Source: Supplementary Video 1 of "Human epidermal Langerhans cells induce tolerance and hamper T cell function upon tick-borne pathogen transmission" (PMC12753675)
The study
The authors ask how human Langerhans cells, the antigen-presenting immune cells of the epidermis, respond to tick feeding, tick salivary gland extract (SGE) and tick-borne bacteria, using patient skin, skin explants and cultured cells.

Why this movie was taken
It is the unstimulated control for a companion movie of cultures given SGE. The cells are Langerhans cells derived from human CD34+ umbilical cord blood progenitors, used as a model of steady-state Langerhans cells. They were grown in serum-free medium with GM-CSF, TNFα, FLT3-L, SCF and TGF-β1. Such cells are known to form dense clusters in culture. Single panel, greyscale live-cell imaging with no fluorescent marker evident; nothing in the frames is labelled. 77 frames; the printed clock runs from 00:00 to 76:00, one step per frame on average. The unit is not printed; hours:minutes is likely. Scale bar 100 µm.

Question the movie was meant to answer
Without stimulation, how do the clusters and the cells around them behave over time in culture?

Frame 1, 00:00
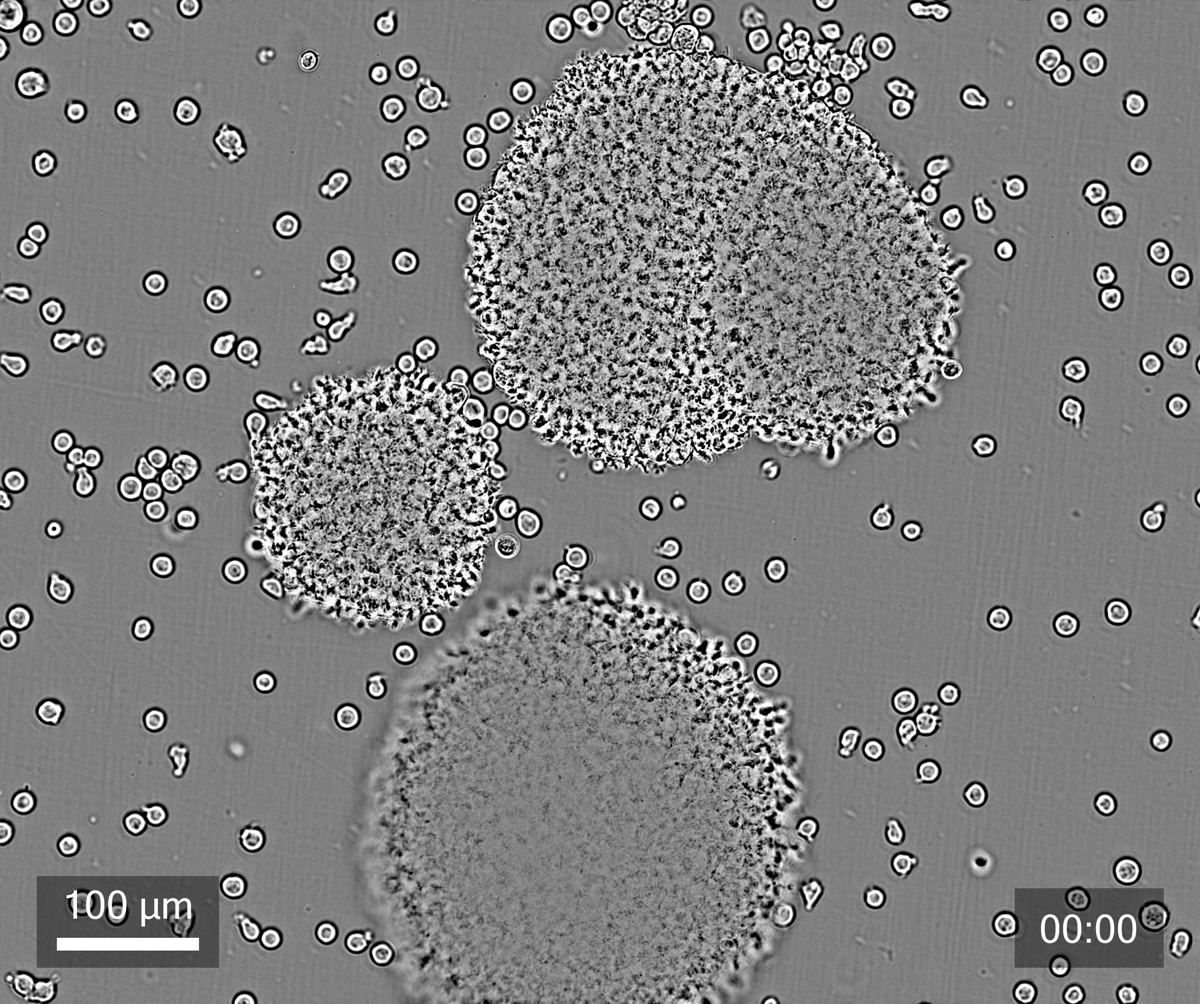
These cultured Langerhans cells are in a strongly aggregated state, in which cell-cell adhesion outweighs dispersal. In the epidermis, Langerhans cells are held among keratinocytes largely by E-cadherin. In culture, TGF-β1 drives CD34+ progenitors toward this fate, and other work shows that the resulting cells use E-cadherin to bind one another in dense clusters, with GM-CSF, TNFα, FLT3-L and SCF supporting their growth and differentiation. When Langerhans cells are activated, they typically loosen these contacts and become migratory, so cluster integrity is a useful readout of steady state. This control asks how stable that state is without SGE.

At the start, the cells form compact, multicellular masses about 170 to 350 µm across, thick enough that the lower one blurs at its edge. The uppermost mass has two lobes joined along a seam, probably two clusters that met and are fusing. Short, blunt cell bodies project from the margins, so peripheral cells are less tightly packed than those inside. Around them lie many single cells, mostly round, a few elongated or with a small protrusion that suggests motility, plus small loose groups. Without markers, these singles could be Langerhans cells, less differentiated progenitors or both, and one frame cannot show whether they are joining or leaving.

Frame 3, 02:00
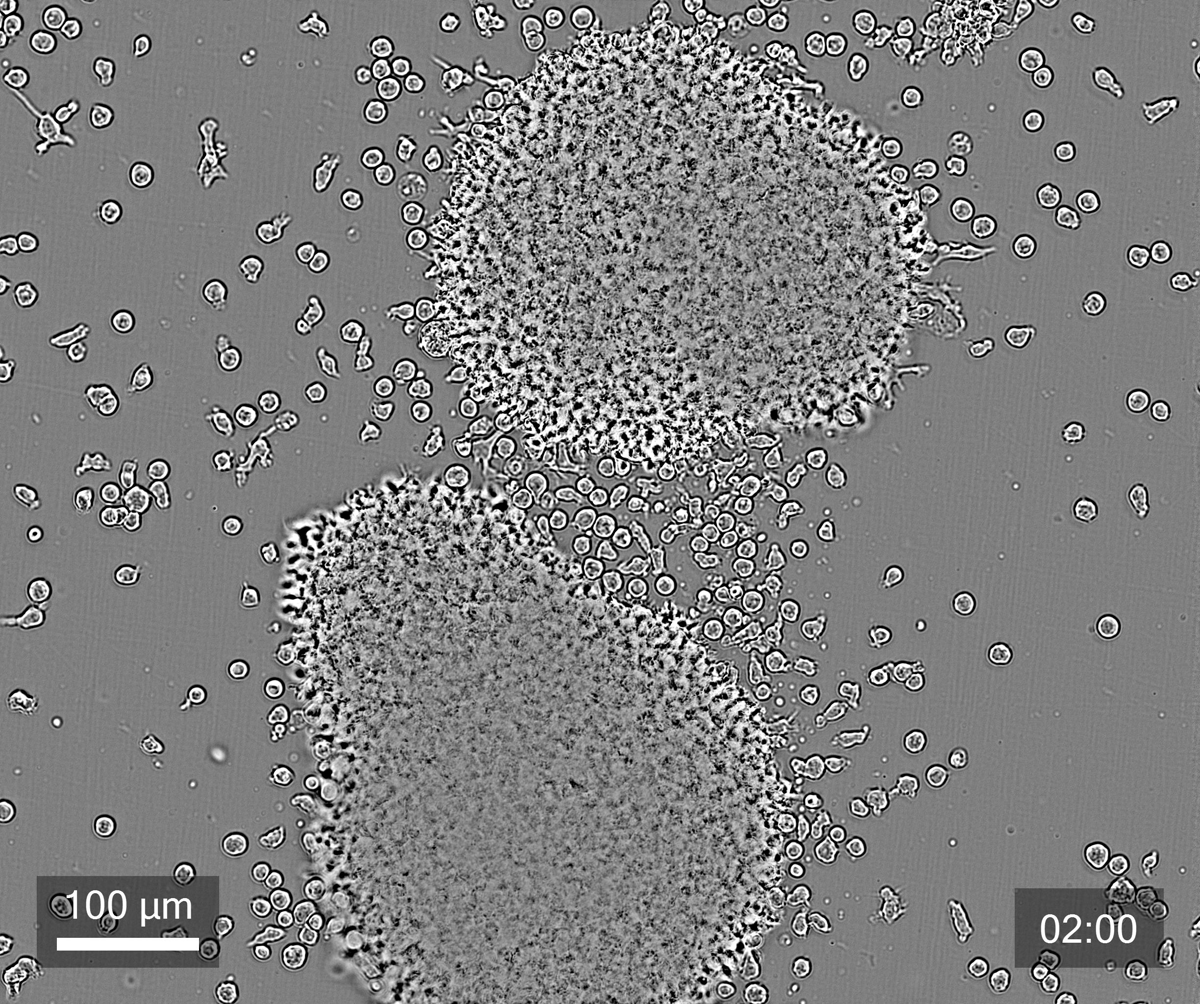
The clusters behave like cohesive, fluid-like tissues: they coalesce on contact, so adhesion still dominates. By 01:00 the smaller cluster has joined the large lower one. By 02:00 their shared flank has smoothed on one side, while a shallow notch remains on the other. The seam in the upper mass has also faded, supporting the earlier guess that it was two fusing clusters. Joining this fast probably reflects bulk drift into contact followed by cadherin-type binding and cell rearrangement, not growth.

Meanwhile, dozens of single cells have gathered in the cleft between the masses and along the lower cluster's flank, too many in this time to come from division. They may be shed by the clusters, attracted to them or settling from the medium; hourly frames cannot separate these. Several free cells have elongated or extended long processes, and cells at the upper cluster's margin reach outward, suggesting substrate attachment and motility. Some dynamic behaviour is therefore normal without SGE.

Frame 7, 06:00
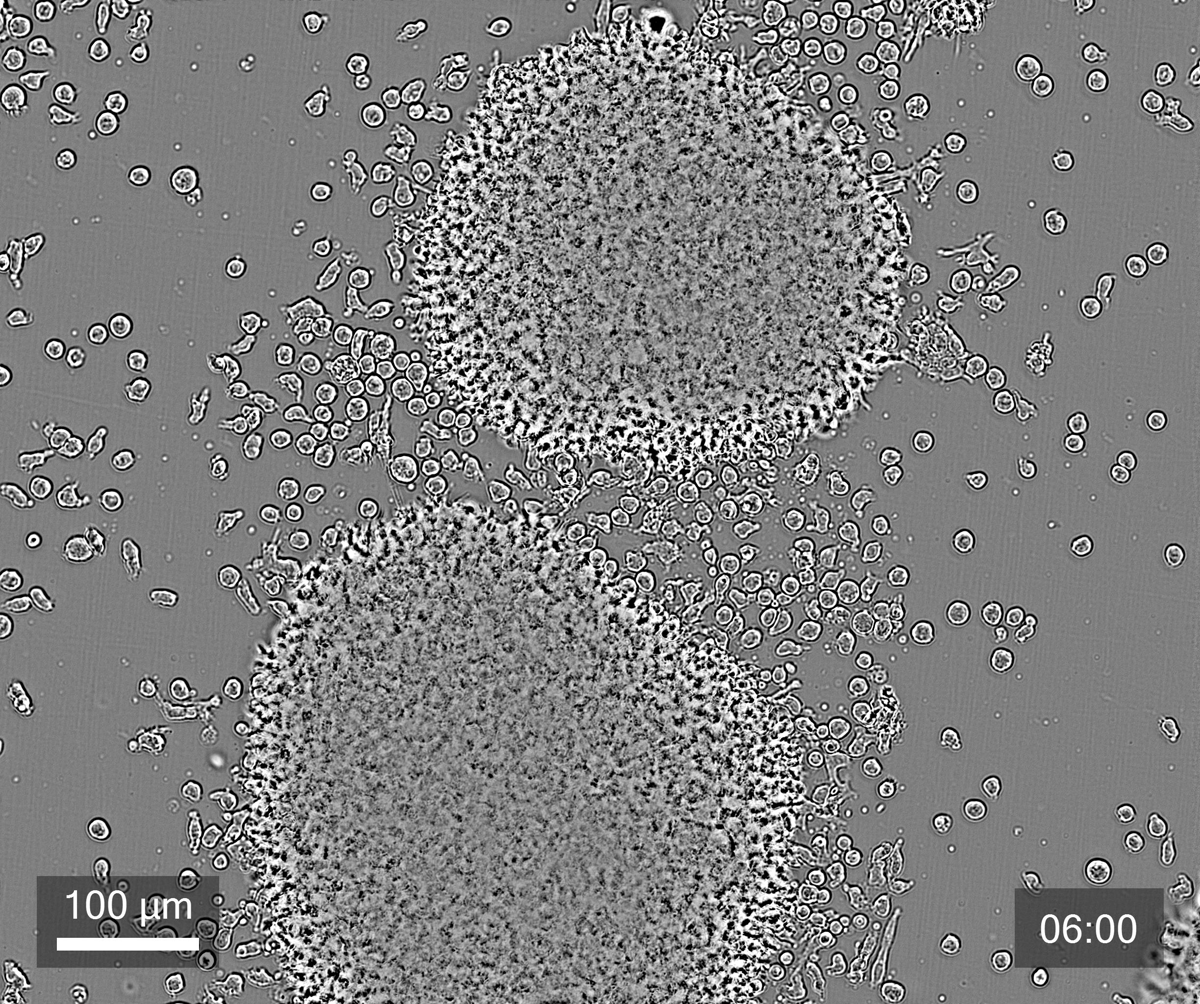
The clusters are relaxing toward rounder, smoother forms, as cohesive cell masses do when their cells can still exchange neighbours and minimise exposed surface. The upper cluster has lost its angular corner at nearly constant width. The lower one has rounded its shoulder, filled the remaining notch and broadened by roughly 50 µm, mostly by 05:00. That probably reflects rearrangement after fusion, perhaps with some flattening; its far end lies out of view, so growth cannot be judged.

The two masses have nevertheless stayed a few cell widths apart throughout, without merging. Adhesion acts only at contact, so proximity alone is not drawing them together, and the cells between them may hold them apart.

Single cells now also crowd the opposite mouth of the cleft, beside the upper cluster, while distant areas stay sparse. This favours shedding or attraction over uniform settling, though flow could also concentrate them. Some marginal cells spread or elongate, but both clusters keep dense, continuous edges, so local motility coexists with strong cohesion.

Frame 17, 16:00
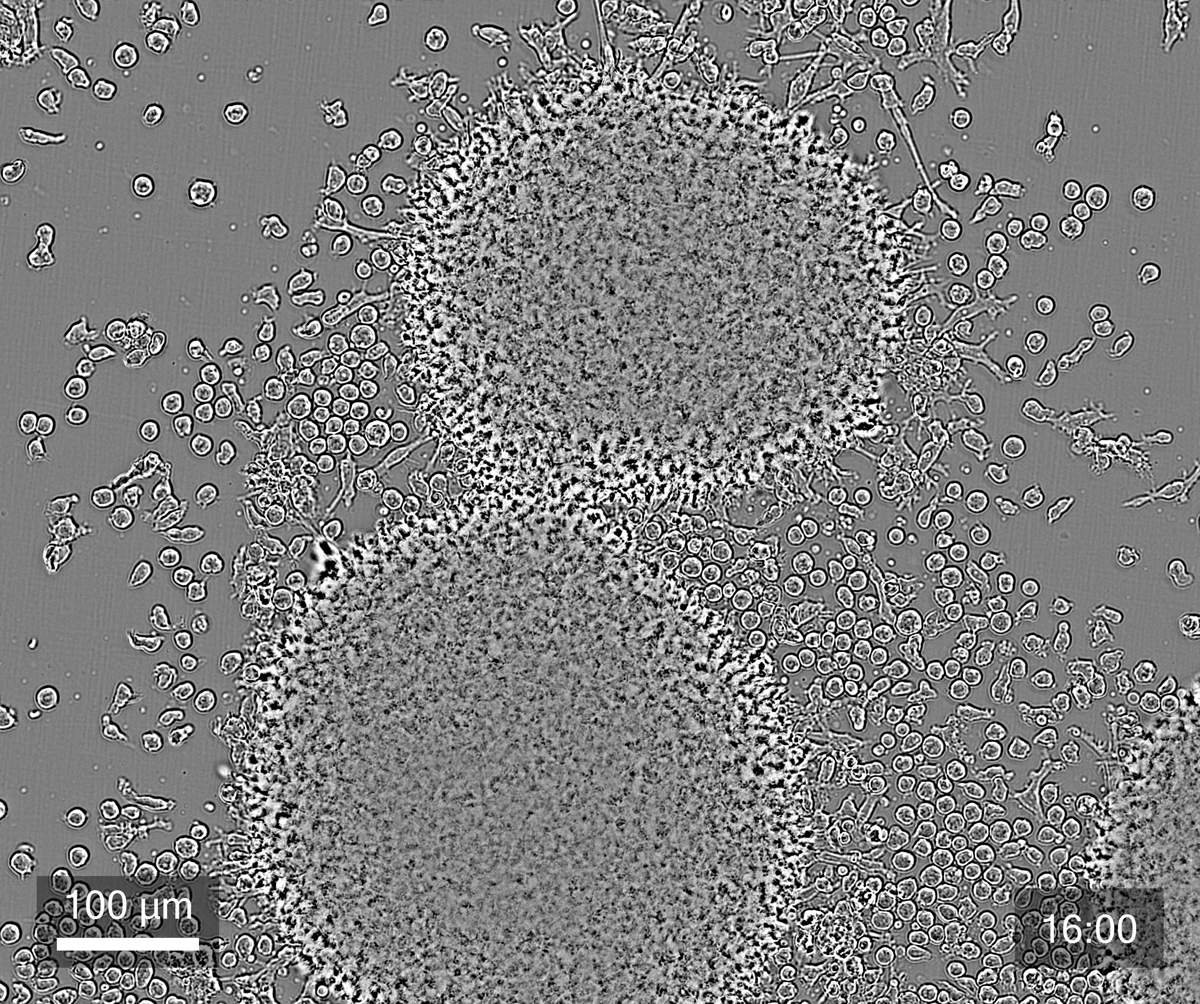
The two large clusters have now joined, so their cells remain adhesive enough to bind a neighbouring mass after hours of separation. By 11:00 fine processes and marginal cells reach into the narrow gap. By 13:00–14:00 the rims meet, and by 16:00 a dense cellular neck links them. The upper cluster's far and near edges both moved toward its neighbour, by about 20 µm, and its width grew only a few per cent. The distance between the facing rims fell by about 40 µm, so the lower cluster's end must have advanced too. Traction through bridging cells, slight expansion or drift could each have closed the gap. This corrects my earlier suggestion: the intervening cells did not keep the clusters apart. The sharp notches beside the neck show that rounding has barely begun.

Marginal cells have meanwhile become more protrusive, with long spindle and branched forms radiating from the upper cluster, yet its rim stays dense. Such dendritic shapes therefore need no SGE and do not by themselves indicate activation.

A third cluster has moved or expanded into view. Round cells now crowd between it and the lower cluster without compacting, perhaps because they are less adhesive. Shedding, recruitment and some division could all contribute.

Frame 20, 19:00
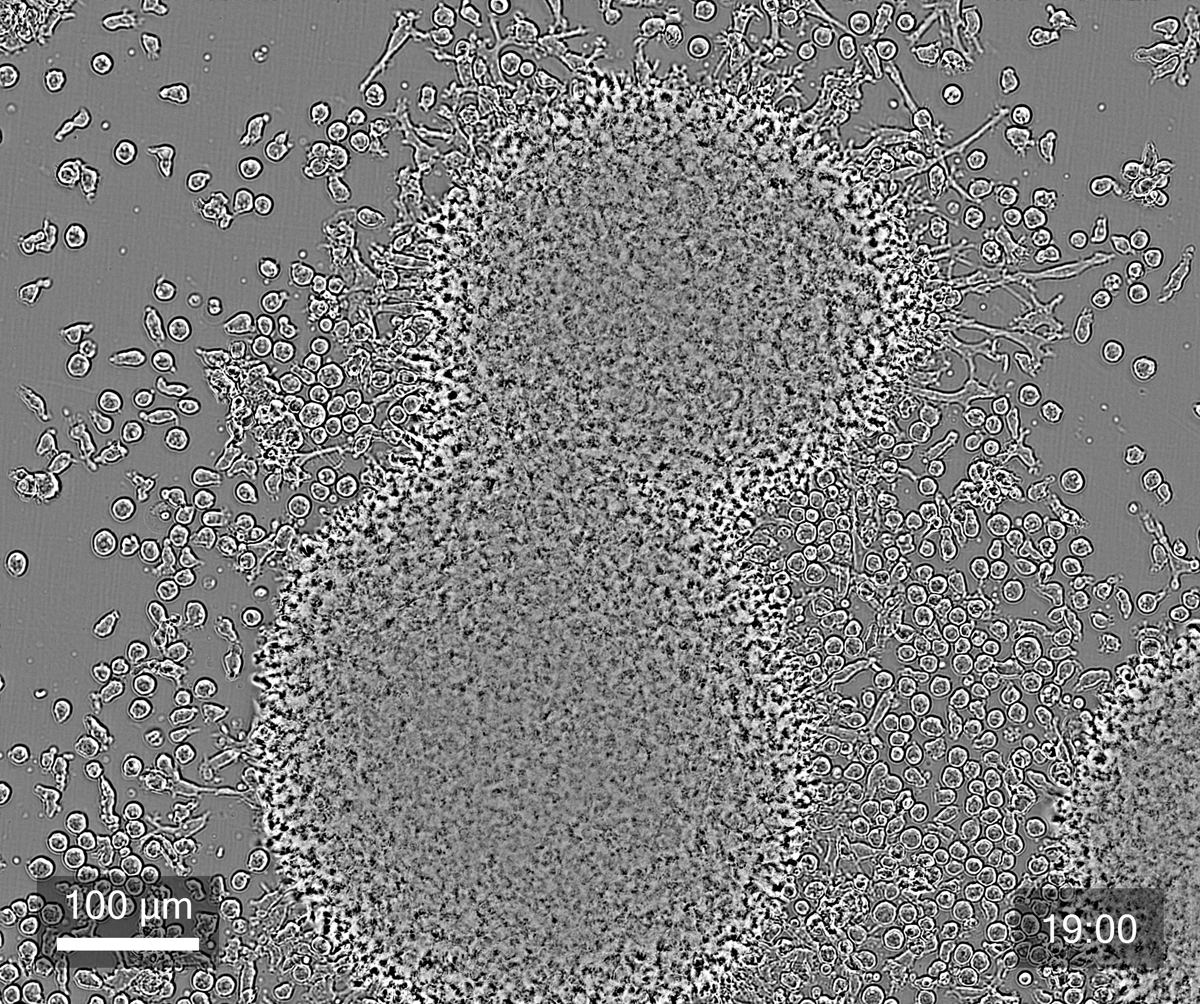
The joined clusters are now fusing into one body, so their cells can still exchange neighbours across the contact. The neck has widened from about 130 to 235 µm in three hours. The packed rims pressed together at 16:00 have thinned to a faint seam by 18:00, and almost none remains at 19:00. The upper cluster keeps its width while the lower one's rounded end moves about 25 µm toward it, shortening the pair. Shortening along the axis as the neck broadens is what surface-tension-like coalescence predicts; growth alone would not shorten it. Cortical contraction probably helps cells trade contacts under adhesion.

The notch has opened on the side with fewer free cells but stays sharper where round cells pack it, still without joining the mass. This fits weaker adhesion in those cells, though they could simply be slow to incorporate.

Marginal cells on the upper cluster now extend branched processes up to 150 µm, yet its rim stays dense. The third cluster's edge has advanced about 20–30 µm, by drift or expansion, without contact.

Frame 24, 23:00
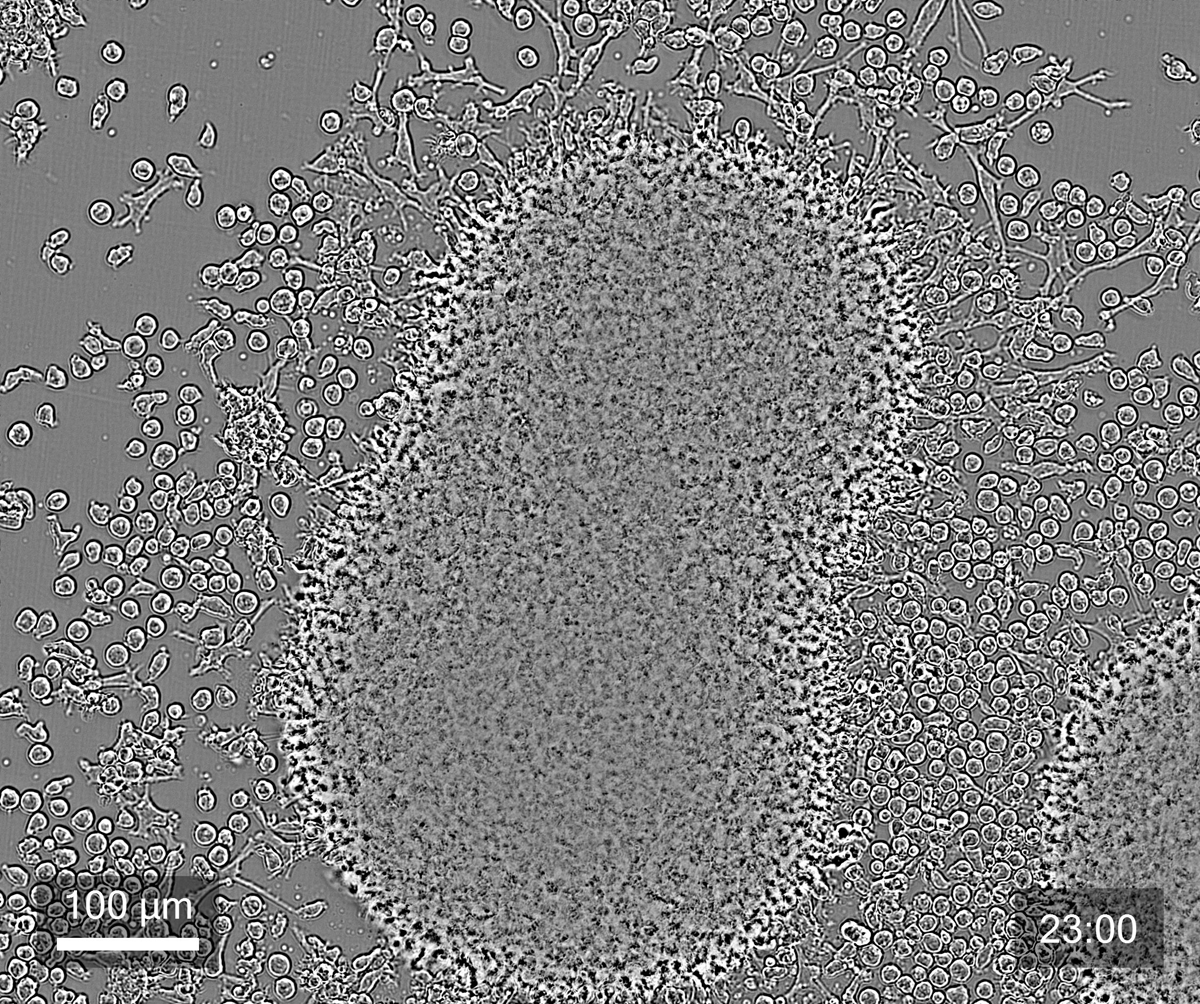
The joined clusters have become nearly one elongated body, because cells exchange neighbours across the whole former contact and pull the mass toward a rounder shape. The neck has widened from about 230 to roughly 330 µm. One notch has flattened out by 22:00–23:00, and the other is now only a shallow dent. The upper end has drawn in steadily by about 40 µm while both lobes keep similar widths, so the tissue is still shortening as its waist fills, more like relaxation than growth.

As this rim recedes, spindle and branched cells remain spread on the substrate beyond it, some apparently separated from it. They probably hold the substrate more firmly than the cluster, so retraction may itself release adherent cells.

The filling notch has moved into space held by round cells, which may have been displaced, covered or incorporated. Round cells have also multiplied or gathered beside the upper lobe. The third cluster advances only slightly and stays separate.

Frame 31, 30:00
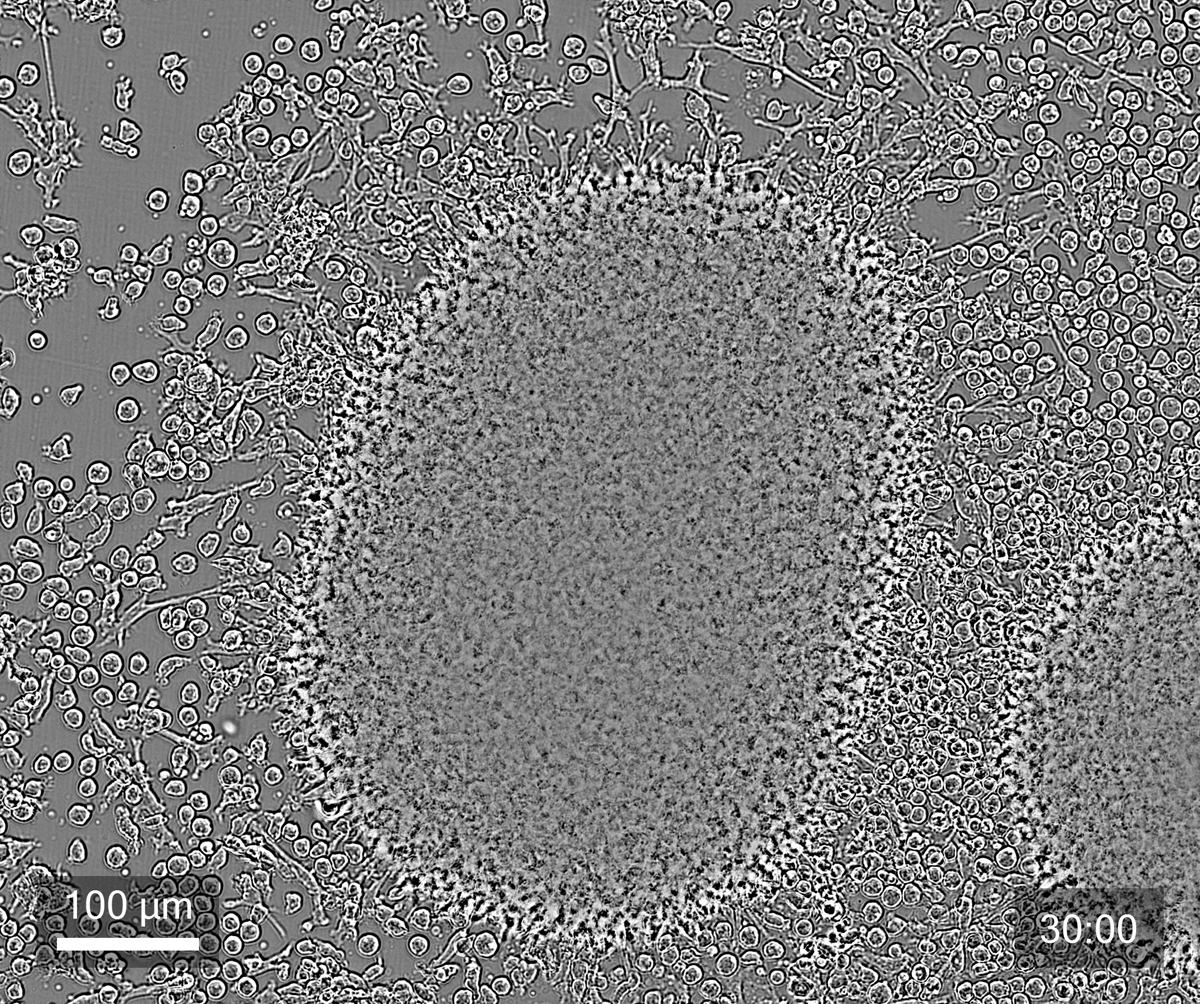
The fused clusters have become a single rounded body, which shows that cells deep in the mass can still rearrange long after the original contact closed. The last dent disappears by about 25:00–26:00. By 30:00 the long axis has shortened from about 605 to 545 µm while the body's narrow width has grown to roughly 400–420 µm. Projected area falls by only about 5%, supporting relaxation under adhesion and cortical tension over net growth, although thickness is unseen.

At the receding end, branched cells stay spread on the substrate, and some still reach the rim through processes. This fits the idea that retraction leaves strongly attached cells behind.

The third cluster has advanced steadily by roughly 30–35 µm, and the fused body's flank bulges toward it, narrowing their gap to about 80 µm. Free cells there are now tightly packed but still outside both rims, probably squeezed together as well as accumulating. Free cells are also filling areas farther from the clusters: on the sparsest side, bare substrate shrinks from about a third to a fifth in these seven hours. Division, shedding, migration and cell spreading remain possible sources. The clusters stay cohesive despite this.

